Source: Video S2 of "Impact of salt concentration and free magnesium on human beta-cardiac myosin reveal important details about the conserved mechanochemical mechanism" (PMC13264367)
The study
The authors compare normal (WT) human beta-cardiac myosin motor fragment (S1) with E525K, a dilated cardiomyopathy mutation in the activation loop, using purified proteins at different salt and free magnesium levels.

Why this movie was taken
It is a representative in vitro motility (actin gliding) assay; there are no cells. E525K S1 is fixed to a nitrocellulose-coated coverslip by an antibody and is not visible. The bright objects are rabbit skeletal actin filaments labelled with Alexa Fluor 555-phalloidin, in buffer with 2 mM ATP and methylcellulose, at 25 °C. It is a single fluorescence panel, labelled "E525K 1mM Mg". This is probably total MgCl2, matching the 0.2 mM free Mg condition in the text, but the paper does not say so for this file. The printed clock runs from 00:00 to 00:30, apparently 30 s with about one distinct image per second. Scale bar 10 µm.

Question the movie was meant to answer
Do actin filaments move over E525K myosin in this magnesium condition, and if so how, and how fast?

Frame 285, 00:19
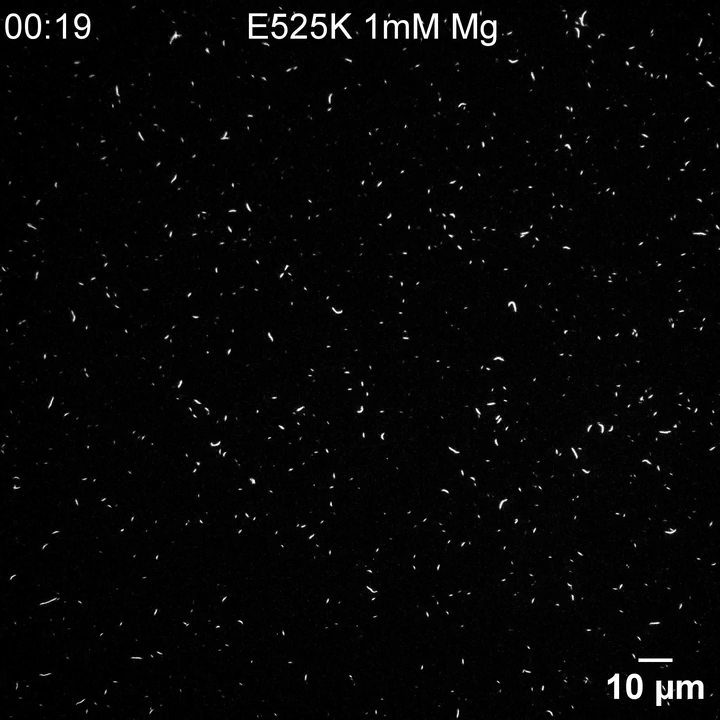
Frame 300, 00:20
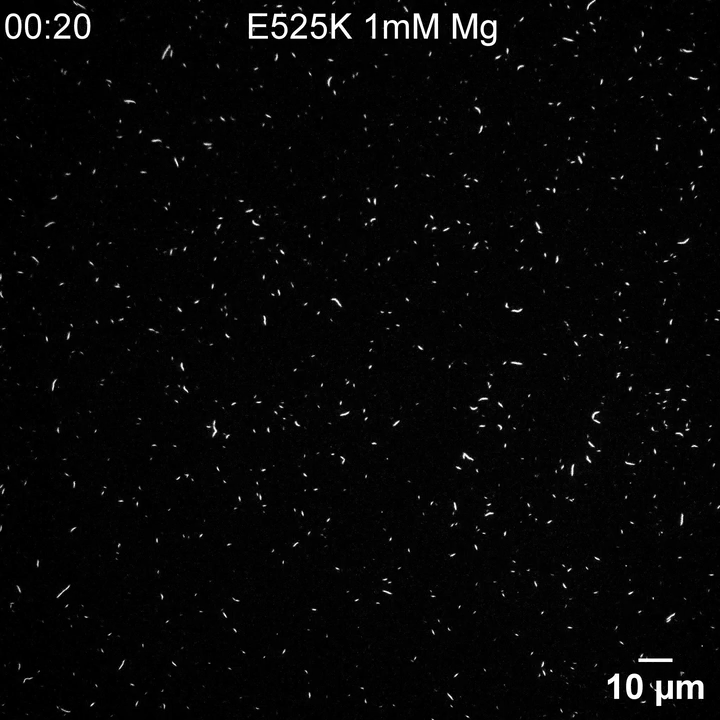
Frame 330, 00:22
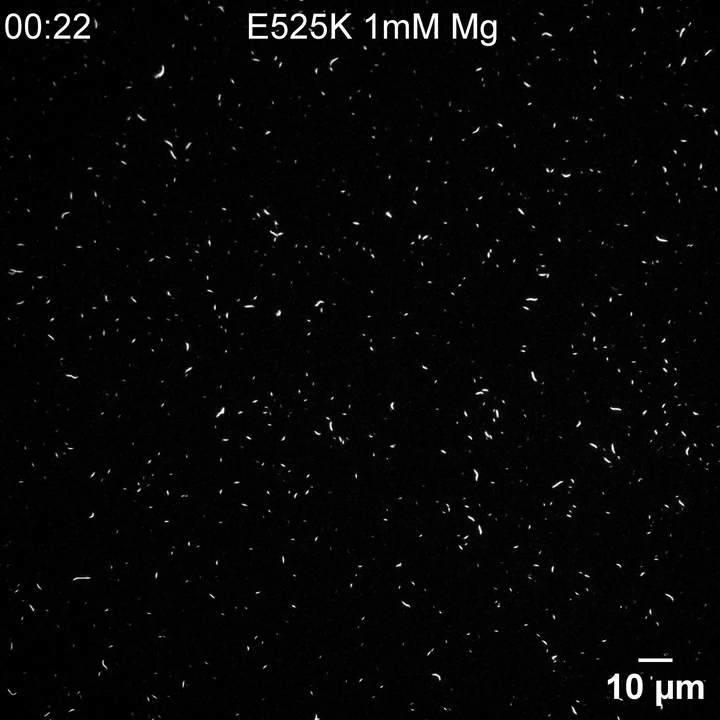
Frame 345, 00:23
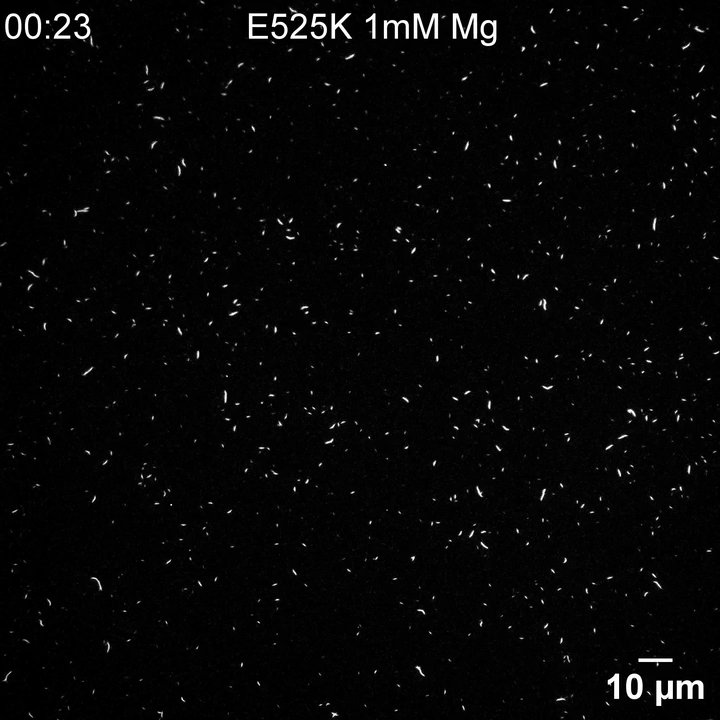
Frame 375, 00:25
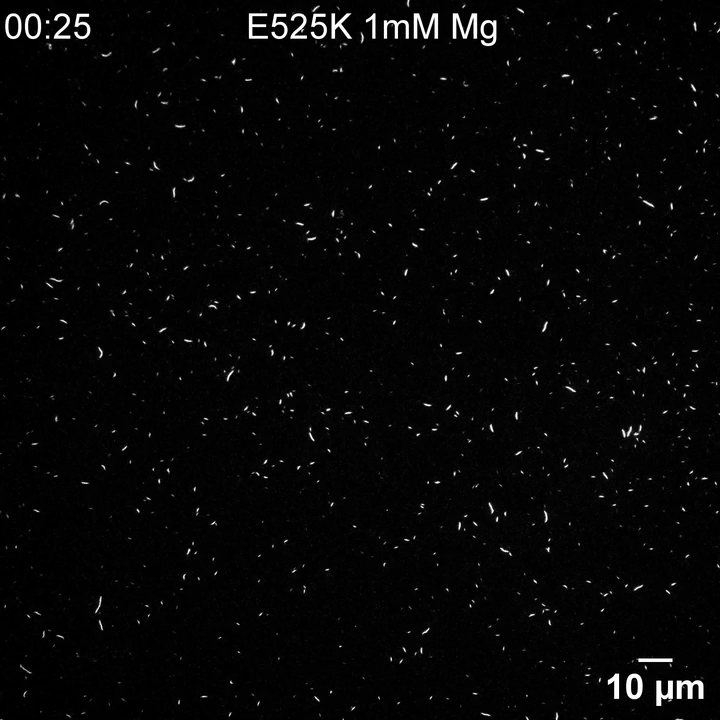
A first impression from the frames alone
A filament folds into a hairpin about 2 µm across, probably snaps near the bend, and its two pieces later glide in opposite directions. The filament curls at 00:18-00:19. At 00:20 it appears as a short and a longer piece with about one third and two thirds of the parent's brightness. Both first move rightward, come within about 1 µm, then part by 00:25, one up and one down. This is the best single record of probable mechanical breakage here. The later separation also suggests that fragments sharing the parent's polarity and initial path can be steered independently, so path choice is not fixed by a surface track. Tension from motors pulling both arms of a tight bend is a plausible cause, but the break itself falls between two images.

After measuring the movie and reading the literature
A gliding actin filament snaps after a U-turn
One moving actin filament makes a tight U-turn and within a second becomes two pieces whose size and brightness add up to the original; breakage of actin by surface-bound myosin is already well known, and a test here did not show that the U-turn caused it.

First, what failed: the test of whether the hairpin caused the break. In this movie 6 of 8 eligible hairpin-shaped filaments are intact one image later and 2 of 8 become pairs, no more than in the time-reversed control (3 of 10); straight filaments also become pairs (13 of 117, reversed 6 of 110). With so few hairpins a link is not excluded, but it is not shown.

The event itself is real. One actin filament of about 4.5 µm, followed from 13 s, makes a U-turn at 19 s with arms about 1.8 µm apart and at 20 s is two filaments. The pieces add up: 15 + 35 pixels against 51, and 86-99% of the parent's mean brightness in all five later images measured, with the short piece steady near 30%. At 19 s nothing else bright enough to be the short piece lies within 13.6 µm, against steps of 3-5 µm per second. Exact end-to-end alignment of two filaments beforehand remains a remote alternative.

Two details change. Travel distances favour the long piece as the leading two thirds, the short one following (inferred). And the break cannot be placed at the bend, because there is one image per second and the filament moves most of its length in that time. The visible radius, about 0.9 µm, is far gentler than the 5.6/µm breaking curvature quoted in PMC3545444. Tension between the arms is untested.

The parting, one piece up and one down at 24-25 s, is also real. It is a single pair and needs no special steering: fluctuation of the leading tip is already described (PMC7948409).

Breakage is not peculiar to this filament. Mean object length falls in 4 of 4 movies and object number rises in 3 of 4; S4 fades and loses objects. Clean splits exceed the time-reversed control clearly only in slow, wild-type S3 (76 against 30), where breaks can be seen directly. More splits among bent filaments there are matched by the same bias in the control, and break sites are not the most curved points.

Breakage was not found in the source paper's searched text, its two motility figures or its supplement. It is already known: PMC7948409 says filaments usually break at sharp turns, and PMC4995457 resolves bend, kink and break. This is one ordinary further example and says nothing specific about E525K or magnesium.

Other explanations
1. A second filament glides in while the parent dims by coincidence: about 1%. Against: nothing bright enough within 13.6 µm at 19 s, against steps of 2.6-4.8 µm/s.
2. A short filament lands from solution as the parent sheds the same length: about 1%. Needs a matched loss.
3. Two filaments joined end to end or overlapped before 19 s: about 3%. Against: constant area and brightness and an unforked outline in 7 of 7 images. Exact end-to-end alignment cannot be fully excluded.
4. Segmentation, compression or splicing artefact: below 1%. The pieces stay separate and part by many µm.
Given that the break is real, its trigger is open: the U-turn (about 45%) against an unresolved kink, dead-head tug of war or buckling unrelated to the U-turn (about 55%). For the second: 6 of 8 hairpins survive, straight filaments split too. Against it: the parent does not visibly slow before breaking (3.0 µm at 18-19 s), and the literature reports breaks at sharp turns.
5. Special steering or surface track: not needed and not tested; only one diverging pair was followed.

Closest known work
PMC7948409 (opened, passages), nearest: HMM motility assay. It states that fragmentation is the basis for more and shorter filaments with time, that it occurs at millimolar ATP, that filaments 'usually break on occasions when they make sharp turns', and it mentions thermal fluctuations of the leading tip. Same phenomenon and same proposed trigger; differs in motor (HMM, not cardiac S1). Left as new: nothing beyond one further example with E525K S1.
PMC4995457 (opened, passages): stochastic breakage on HMM at up to 2 mM ATP; high-speed video shows the leading tip slowing, usually at a bend, then a kink and a break. Differs: skeletal HMM, break time resolved.
PMC3545444 (opened, passages): myosin filaments buckle and break actin on membranes at low ATP; quotes 5.6/µm. Differs: geometry and ATP.
PMC9691020 (opened, passages): earlier E525K motility with HMM constructs, imaged at 1 frame per second; no breakage found in those passages.

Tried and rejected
Measurements that went against a bend-causes-break reading or failed:
- Hairpins in this movie: 6 of 8 intact, 2 of 8 pairs, reversed 3 of 10. The second 'pair' (206,211 at 6 s) already looks like two filaments.
- S1 hairpins: 4 of 8 intact, 2 pairs, 2 lost; reversed 5 of 6 intact, 1 lost.
- S3 bend effect: present forward (odds ratio 2.9) but also in the time-reversed control (8.3), so not usable.
- Break-site curvature rank: 0.55 ± 0.04 in S3, 0.50 ± 0.05 in S1, 0.43 ± 0.06 in main; no preference, though gliding and resolution blur it.
- Split counts in fast movies: S1 37 against 33, main 37 against 27, S4 3 against 2; not clearly above control.
- S4 object number falls and it fades by over half.
A possible second case: a strongly bent filament near the left edge (22,642) at 2 s, brightness 9894, is followed at 3 s by pieces of 5497 and 4812; it was picked by eye and lies outside the edge limit of the count. The requested omitted frames do not exist in the file.

